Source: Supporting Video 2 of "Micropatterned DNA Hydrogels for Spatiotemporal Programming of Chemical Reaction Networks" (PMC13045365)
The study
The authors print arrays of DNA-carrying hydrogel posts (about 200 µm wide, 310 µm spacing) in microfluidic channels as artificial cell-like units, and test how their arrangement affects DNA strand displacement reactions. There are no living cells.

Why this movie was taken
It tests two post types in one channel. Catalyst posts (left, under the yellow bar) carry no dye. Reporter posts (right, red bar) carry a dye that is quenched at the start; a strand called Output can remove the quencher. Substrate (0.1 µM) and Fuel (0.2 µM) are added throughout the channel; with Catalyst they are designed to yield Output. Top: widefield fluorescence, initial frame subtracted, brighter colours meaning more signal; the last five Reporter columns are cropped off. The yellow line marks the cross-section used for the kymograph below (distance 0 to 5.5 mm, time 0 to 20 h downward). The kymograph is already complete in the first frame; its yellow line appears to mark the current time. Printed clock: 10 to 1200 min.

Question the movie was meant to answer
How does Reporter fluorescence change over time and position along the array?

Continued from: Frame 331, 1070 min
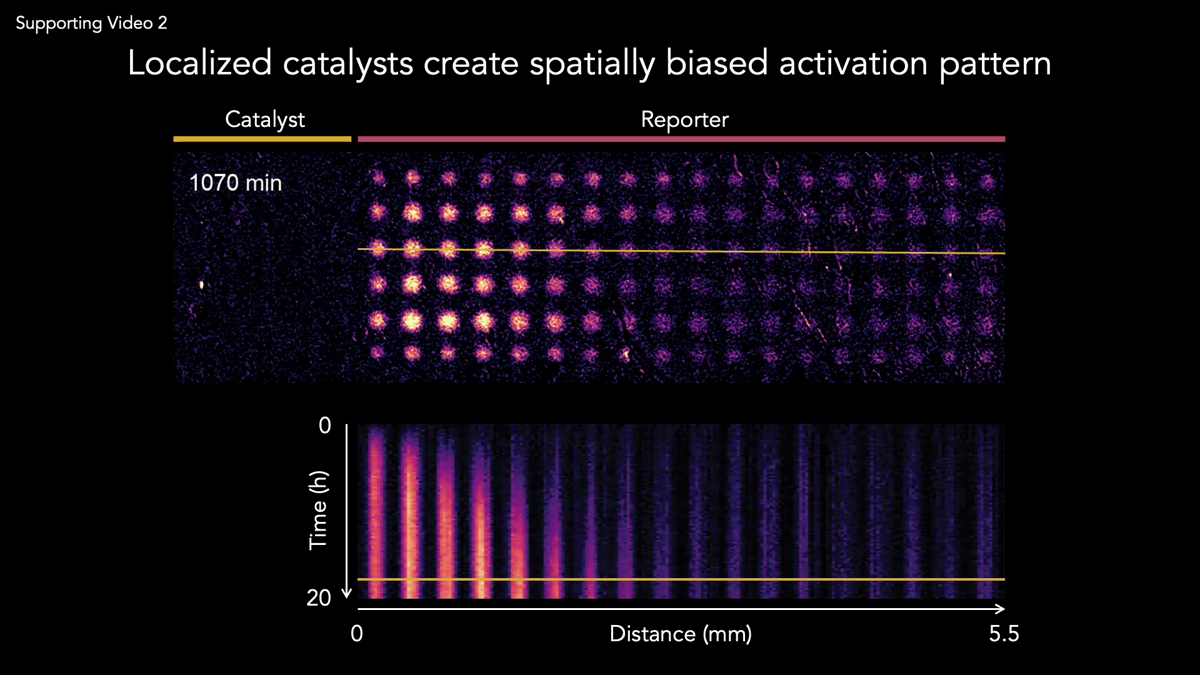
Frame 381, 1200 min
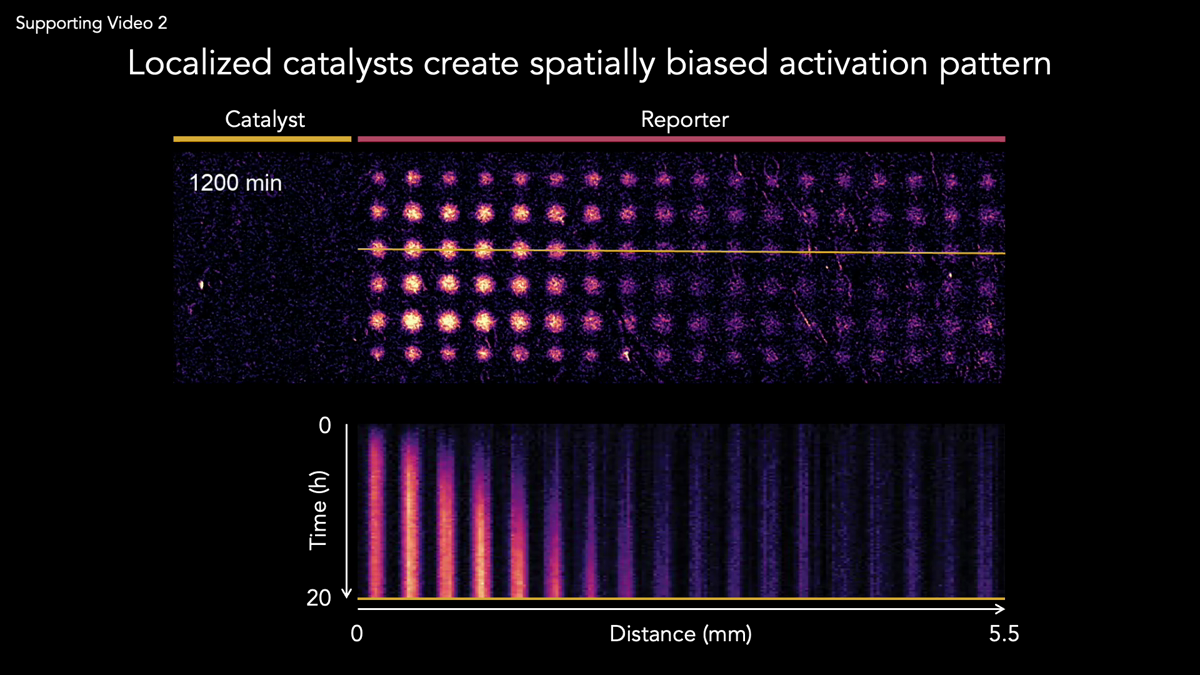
At 20 h the receiver array is still filling at its active edge and has not reached a steady state. From 1070 to 1200 min the first four Reporter columns stay essentially level, while the fifth to seventh keep gaining unquenched dye; the seventh gains about as much as the sixth, and the eighth and ninth rise a little. The Catalyst-driven signal as a whole now grows at only about a fifth of its rate in the first hours.

So Catalyst confined to one end, with Substrate and Fuel supplied everywhere, produced a strong response limited to roughly the first 2 to 2.5 mm. It sits on a weak response without Catalyst-side bias: the distant posts have more than doubled since 85 min and reach roughly a quarter of the brightness of filled columns. The pattern is best read as a record of where Output has been captured, rather than a map of free Output now. With more time and Substrate it would probably keep creeping outward, while leak slowly erodes the contrast.

This movie cannot tell whether widening diffusion distance or falling Substrate slows the front.

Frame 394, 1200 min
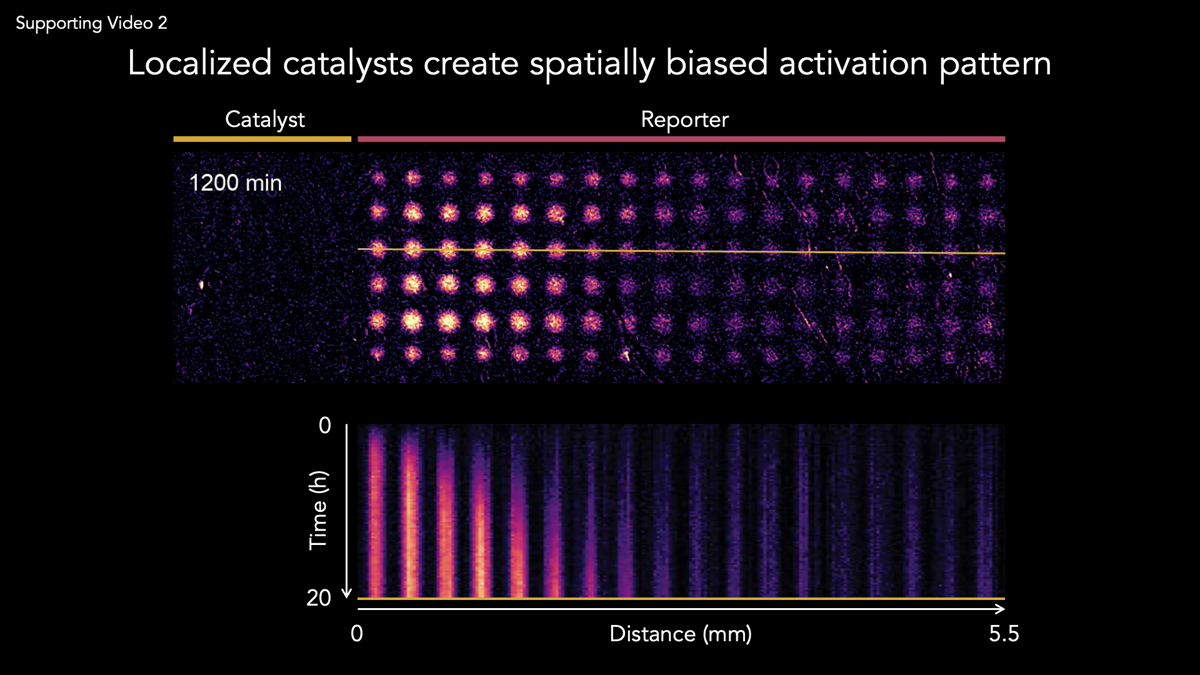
The Reporter posts show no new reaction here because no experimental time passes: the clock and the kymograph marker both stay at 1200 min, so the movie is holding its last image. The unchanged posts are therefore not evidence that the strand exchange has stopped or reached a steady state.

The held pattern is the 20 h outcome already described. Reporter capture is near its ceiling in the columns beside the Catalyst, partial through about the ninth, and weak beyond. Whether Output would have kept moving outward remains a guess. Posts without Catalyst under the same supply would show how much of the weak distant signal is leak, and refreshing Substrate and Fuel late in the run would test whether supply limits the front.

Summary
This cell-free system works like senders and receivers in a tissue. Catalyst posts are designed to convert Substrate and Fuel into Output, which diffuses away; Reporter posts capture Output, lose their quencher and light up. At 10 min no Reporter had detectably gained signal. By about 35 min the whole array showed a weak rise, which slowed after the first hours but continued to 20 h, probably leak. By about 55 min the two columns nearest the Catalyst pulled ahead. The third stood out by 160 min, the fourth by 240, the fifth between 330 and 435, the sixth by 570, the seventh by 735 and the eighth by 900. Meanwhile the first column levelled off between about 240 and 435 min, the second by about 570 and the third by about 735 to 900. This order suggests that each column captures Output until its quenched Reporter runs low, then lets more pass. At 1200 min the fifth to ninth columns were still gaining, so the array had not reached steady state.

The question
Reporter fluorescence rises first and most beside the Catalyst, then spreads outward column by column over 20 h. The movie answers this clearly as a description: 240 min shows two bright columns, a weaker third and a faint fourth; by 570 min the response reaches the sixth, by 900 min the eighth, and 1200 min shows a graded response over roughly 2 to 2.5 mm. Beyond it, distant posts brighten slowly and evenly to roughly a quarter of the filled level. The kymograph shows the same order along one row. The movie only partly answers why. Sequential plateaus favour saturable capture, but no Catalyst-free array is shown, free Output is not measured, and the last five columns are cropped.

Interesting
First, distant Reporters brighten within about 35 min and then keep rising slowly, more than doubling between 85 and 1200 min. An early burst from free Output or faulty Substrate followed by slow Substrate and Fuel leak could explain this; both kinds of background have been proposed in another entropy-driven amplifier (PMC13638220). Illumination drift is unlikely, because filled posts and the Catalyst region stay flat. I am moderately confident that it is not Output from the Catalyst posts, since the gain does not fall off toward the far end. Catalyst-free arrays and purified Substrate would separate the sources.

Second, the first column levels off below the second, and outer-row posts are smaller and dimmer. Reporter content probably sets each post's ceiling, with moderate confidence; uneven illumination is an alternative. Flooding the array with Output at the end would measure each post's capacity.

Third, the front slows. Columns two to seven reached the same brightness above the distant posts at about 150, 280, 420, 600, 800 and 1070 min, close to distance growing as the square root of time. A widening filled zone would do this, but dwindling Substrate would also slow it, and my confidence in separating them is low. One outer row leads around 900 min, but its distant posts are also brighter and the opposite edge shows no matching lead, so an edge effect is doubtful. Refreshing Substrate and Fuel late, and varying Reporter loading or margin width, would test these.

